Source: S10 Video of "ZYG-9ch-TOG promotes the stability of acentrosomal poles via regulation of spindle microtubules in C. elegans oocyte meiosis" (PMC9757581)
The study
Oocyte spindles form poles without centrosomes. The authors use auxin-induced degradation to remove the microtubule-associated protein ZYG-9 from spindles that have already formed, and ask what it does there.

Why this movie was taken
It is the no-auxin control for testing ZYG-9 removal on one-poled spindles. The oocyte, arrested in metaphase, comes from a worm given klp-18(RNAi); without this kinesin, microtubule minus ends gather into a single pole. It was dissected into control Meiosis Medium. It expresses mCherry::tubulin (microtubules), GFP::ASPM-1 (spindle pole marker) and degron::GFP::ZYG-9. Left: merge, tubulin magenta and GFP green. Right: GFP channel alone, grey; the caption names ZYG-9 here, but both ASPM-1 and ZYG-9 carry GFP, so the signal is probably mixed. Each frame is a maximum projection of 15 confocal slices 1 µm apart, one every 30 s; printed clock (min:sec) 00:00 to 10:00. Scale bar 5 µm.

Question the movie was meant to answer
How do the shape of the spindle and the GFP-marked pole behave over time when no auxin is added?

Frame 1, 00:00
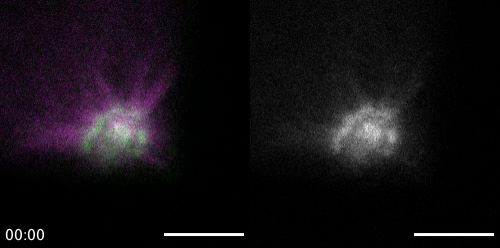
This oocyte holds a metaphase I-type spindle built without centrosomes. Normally, microtubules nucleate around the chromosomes, and the kinesin KLP-18 helps sort their minus ends outward, where they are gathered into two poles. Without KLP-18, the minus ends converge on one central pole and the plus ends point outward. ASPM-1 marks minus-end-rich poles and, in other work, acts with dynein to focus them. ZYG-9, an XMAP215-family protein that promotes microtubule growth and partners with TAC-1, also concentrates at poles. The wider experiment asks whether a pole that has already formed still needs ZYG-9. Here, with no auxin, degron-tagged ZYG-9 should remain, so this oocyte sets the baseline for arrest, dissection and imaging.

The spindle is already monopolar: tubulin bundles splay from a single GFP-rich mass about 4 µm across, with no second pole in view. The pole is not a simple point, because GFP forms a bright core partly surrounded by an arc with brighter patches, perhaps several minus-end clusters held together. Faint GFP also follows some bundles outward, though ASPM-1 and ZYG-9 cannot be told apart. Chromosomes are unlabelled; they probably lie among the radiating bundles, in the darker gaps beyond the pole.

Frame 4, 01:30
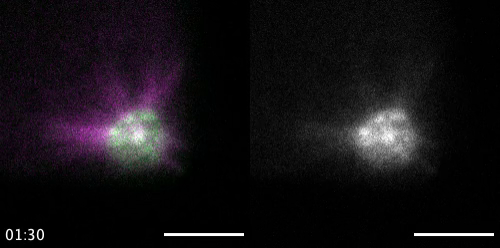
The single pole holds together while its appearance changes from an arc to a filled mass, and a shift in depth or tilt probably explains at least part of that. The GFP arc is clearest at 00:30. By 01:00 it has given way to a more filled, rounded mass, and by 01:30 that mass contains several bright foci: one near the centre, one where the thickest microtubule bundle enters, and others along the rim. At 00:30 the diffuse cytoplasmic tubulin and GFP also dim sharply and the oocyte's edge jumps outward by nearly 1 µm, both partly reversing at 01:00, so the whole oocyte probably moved just as the arc looked sharpest. Dynein working with ASPM-1 could also be pulling neighbouring minus-end clusters together, but this sequence does not require it.

Tubulin bundles still fan out from this one mass, and the thickest becomes denser close to the pole. The pole shortens slightly, from about 4.6 to 4.1 µm on its long axis. Its centre moves about 1.2 µm while the oocyte's edge moves roughly half as far, so drift explains only part of the shift. No fragments leave the pole, so minus-end cohesion persists while ZYG-9 should still be present.

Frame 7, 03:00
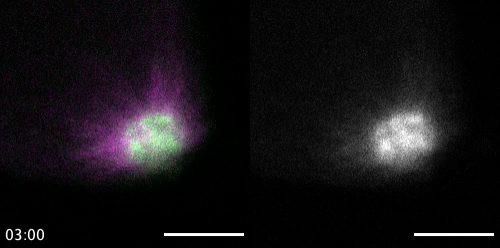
The monopolar spindle seems to turn as a unit while its pole stays intact. At 02:00 the thick bundle resolves into several thinner ones, and a straight bundle with faint GFP along it stands out on the side facing away. By 03:00 that side has one broader, more upright sheaf, while the opposite bundles have swung in the same rotational sense. The pole's own long axis turns the same way, by roughly 20° since 01:30. The tubulin-rich focus at the pole's centre, perhaps a bundle seen end-on, also fades by 02:30. Together these favour rotation over purely internal re-sorting, strengthening the caution about the earlier arc-to-disc change, although individual bundles could also be pivoting or turning over.

The pole remains about 4 µm across, with GFP patches around slightly darker gaps, so minus-end clusters probably stay crosslinked as their arrangement or viewing angle changes. It shifts about 1 µm while the oocyte's edge moves only about 0.6 µm the same way, so drift is part of the movement but may not be all of it. Pole GFP is about 15% brighter at 03:00 than at 02:30, but depth could explain this; there is no sign of pole loss or splitting.

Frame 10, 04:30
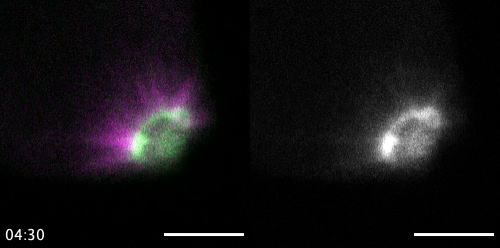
The single pole probably forms a curved shell of linked minus-end clusters rather than a solid ball, and the turning spindle now presents it from another angle. At 03:30 GFP is still patchy across the pole, but its brightest part already lies along the side where the thick bundle enters, beside a darker gap. By 04:00 a dense focus stands there and the interior has dimmed. By 04:30 a thin band of GFP arches over the gap and links that focus to a second bright patch, where other bundles meet the pole.

This arc resembles the one at the start, so the filled shape in between could be the same shell seen more face-on. Local concentration remains possible: tubulin also becomes denser beside the brightest focus, so dynein and ASPM-1 may be drawing minus ends together there. The upright sheaf meanwhile gives way to shorter, splayed bundles, through tilting or remodelling. The pole also changes outline, from about 4.4 by 3.4 µm at 03:00 to 4.9 by 2.9 µm at 04:30, while its projected area hardly changes. A tilted shell or a stretched pole would both look like this. The two bright regions remain connected, so it has not split.

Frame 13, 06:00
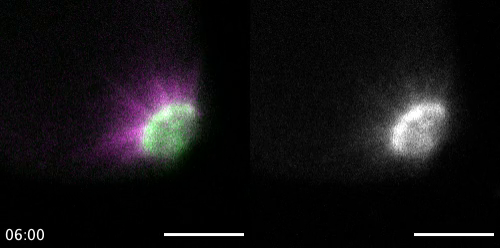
The interrupted GFP rim along the pole's cytoplasmic face becomes continuous again without the pole breaking, so its minus-end clusters stay linked while their apparent arrangement changes. At 05:00 the second focus has become nearly as bright as the first, the rim between them dips inward and falls to about 60% of their brightness, and each focus carries its own tubulin fan. By 05:30 the link is brighter, and the second focus looks like a small loop around a dark centre. By 06:00 the link has nearly matched the foci, and they have blended into one smooth, convex rim around a dimmer, filled interior. The dimmer body behind the rim stays continuous throughout, at least about 2.4 µm wide, so this is a notch in one face rather than a near-division of the pole.

Microtubules reorganise to match: the dense bundle beside the brightest focus loosens, and finer bundles now fan almost evenly from the rim. The concentration I proposed there at 04:30 was therefore transient at most. Dynein and ASPM-1 may be pulling the clusters together, but a shell turning to show another face could also produce this sequence. The pole shortens from about 4.8 to 4.4 µm and remains single, so with ZYG-9 presumably retained, its internal pattern varies far more than its overall integrity.

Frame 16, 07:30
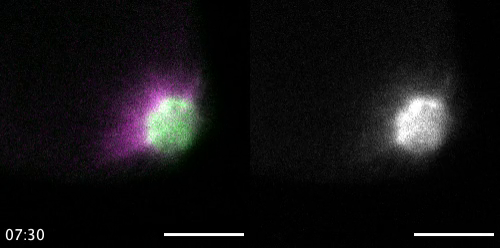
The pole keeps its minus-end clusters linked as its bright rim is briefly notched again and its outline then rounds up. At 06:30 the smooth GFP rim divides into two bright segments separated by a shallow notch, each with dense tubulin beside it. The rim between them keeps about 80% of their brightness, and the pole is no narrower there than at 06:00. By 07:00 the rim is continuous and convex again. A change and recovery within 30 s frames fits a small tilt of a lobed shell, though quick elastic movement of linked clusters, perhaps with dynein and ASPM-1, is also possible.

The pole goes from about 4.6 by 3.0 µm at 06:30 to a rounder, more evenly filled 4.0 by 3.3 µm at 07:30, with almost the same projected area. Its bundles blur into a closer tubulin halo, and an upright bundle with faint GFP, clear at 07:00, is barely visible. These joint changes suggest the shell turning more face-on, as probably at 01:30, though real reshaping and bundle shortening remain possible. No fragment separates, so the single pole persists without auxin.

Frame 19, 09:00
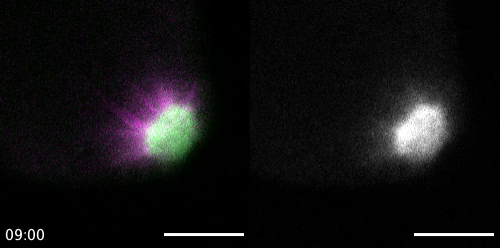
The pole stays cohesive while the microtubule fan around it sharpens again. By 08:00 the halo has resolved into broader bundles. At 08:30 a straight bundle about 2 to 3 µm long stands out along the oocyte's edge, and by 09:00 it is faint while several thin bundles splay from the cytoplasm-facing side. Their return weakens the idea from 07:30 that bundles had shortened; blurring or a change of angle explains that halo better. The edge bundle's brief appearance could be microtubule growth and loss, or a bundle swinging in and out of view. It carries almost no detectable GFP, although bundles in a similar place at 02:00 and 07:00 carried clear GFP. It may therefore be a different or newly grown bundle with few minus ends, unless it moved between the exposures for the two labels.

The pole keeps its size, about 4 by 3.1 µm, and its GFP remains brightest where the bundles enter, fitting minus-end clusters concentrated there. Nearly all bundles point into the cytoplasm, so the pole probably sits close to the cortex. No fragment or second pole appears, so minus-end cohesion persists without auxin.

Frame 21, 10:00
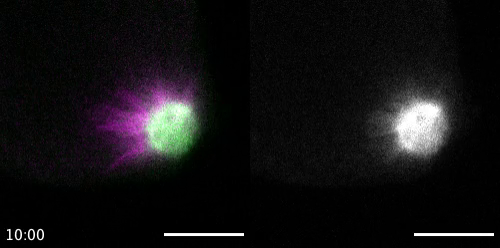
The spindle ends the ten minutes with one cohesive pole and a robust microtubule array. At 09:30 one straight bundle reaches about 4 µm into the cytoplasm, and by 10:00 it is part of a broader fan, with another bundle splaying beside it. Microtubules may be growing and being recruited into bundles, or the turning spindle may be bringing existing bundles into view. These bundles are rich in tubulin but carry almost no GFP above the surrounding glow, unlike most earlier bundles. They may be distal or newly grown microtubules with little ASPM-1 or ZYG-9, unless they moved between the exposures for the two labels.

The pole rounds up to about 3.8 by 3.4 µm, and its flattened cytoplasmic face becomes convex. One small, slightly darker gap remains inside it. The projected pole is about 15% smaller than at 00:00, so slight net compaction is possible, though a change of viewing angle could look the same.

Without auxin, the pole therefore changes shape but never splits or sheds fragments, so imaging and dissection alone do not break it up. ZYG-9's role must come from comparison with auxin-treated oocytes.

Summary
Without KLP-18, microtubule minus ends gather at one acentrosomal pole, and bundles radiate outward from it. Other work shows that dynein holds such a monopole together (PMC8963883); ASPM-1 probably acts with it, and ZYG-9 is also concentrated there. The oocyte already has one pole at 00:00, with a patchy GFP arc around a bright core and bundles extending in several directions. From about 02:00 to 06:00 the pole's long axis turns by roughly 40°, in the same sense as the bundles swing at 02:00–03:00. The pole's internal pattern varies: patchy and filled at 03:00, an arc with two foci at 04:30–05:00, smoothly rimmed at 06:00, notched at 06:30, and rounded at 07:30 and 10:00. Much of this fits a lobed shell turning in depth, though elastic rearrangement of linked clusters is possible. Bundles blur around 07:30 but fan out strongly by 10:00. The pole goes from about 4.6 by 3.4 µm, with a ragged outline, through 4.9 by 2.9 µm at 04:30, to a rounder, brighter 3.8 by 3.4 µm.

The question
Without auxin, the spindle stays monopolar and its GFP-marked pole stays cohesive for ten minutes. No fragment or second pole appears, and the foci of 04:30–06:30 remain joined by a continuous body at least about 2.4 µm wide. The pole ends rounder and about 15% smaller in projection, so slight compaction is possible. The microtubule fan changes orientation and sharpness but persists. The movie answers clearly for pole integrity and only partly for shape, because projection mixes rotation with remodelling. Shared GFP prevents separate tracking of ASPM-1 and ZYG-9. As one control oocyte, it shows that the pole can survive dissection and imaging; it cannot show what ZYG-9 does. In the study's matching auxin recording the GFP-marked pole also stays single.

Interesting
1. Late bundles lack GFP. Until about 08:00 most bundles carry faint GFP in proportion to their tubulin, but the bundles that stand out at 08:30, 09:30 and 10:00 carry almost none. They could be newly grown or distal microtubules with few minus ends, or they could have moved between the exposures for the two labels. Confidence is high for the difference, low for the cause. Test: simultaneous two-colour imaging, with separate colours for ASPM-1 and ZYG-9 and a plus-end marker.

2. The pole moves about 3.3 µm, nearly all by 05:30, while the nearby side of the oocyte moves only about 2 µm. The pole nears that side but draws away from the adjacent one, so its distance to the nearest edge changes little; it seems to move into a rounded corner. The oocyte could be rolling or drifting. In intact oocytes, inward packing of yolk by kinesin-1 appears to push the spindle outward (PMC12475937), and dynein could also pull. Confidence is moderate for the movement, low for the cause. Test: mark the cortex and track in 3D.

3. Pole GFP rises by more than half and tubulin next to the pole roughly doubles, while the diffuse cytoplasmic signals fade. Both labels rising together favours a change in depth, although recruitment is possible. Pole GFP also rises, by about 30%, in the study's bipolar no-auxin oocyte. Confidence is high for the change, low for the cause. Test: sum intensities through depth, with a reference marker.

4. The pole contains a darker gap about 1 µm across, followed from 03:30 to 05:30 and seen again at 06:30, where tubulin is also lower. A hollow or porous network of minus-end clusters fits this, perhaps enclosing organelles or chromosomes. Confidence is moderate for the gap, low for its contents. Test: chromosome and membrane markers, with electron tomography.

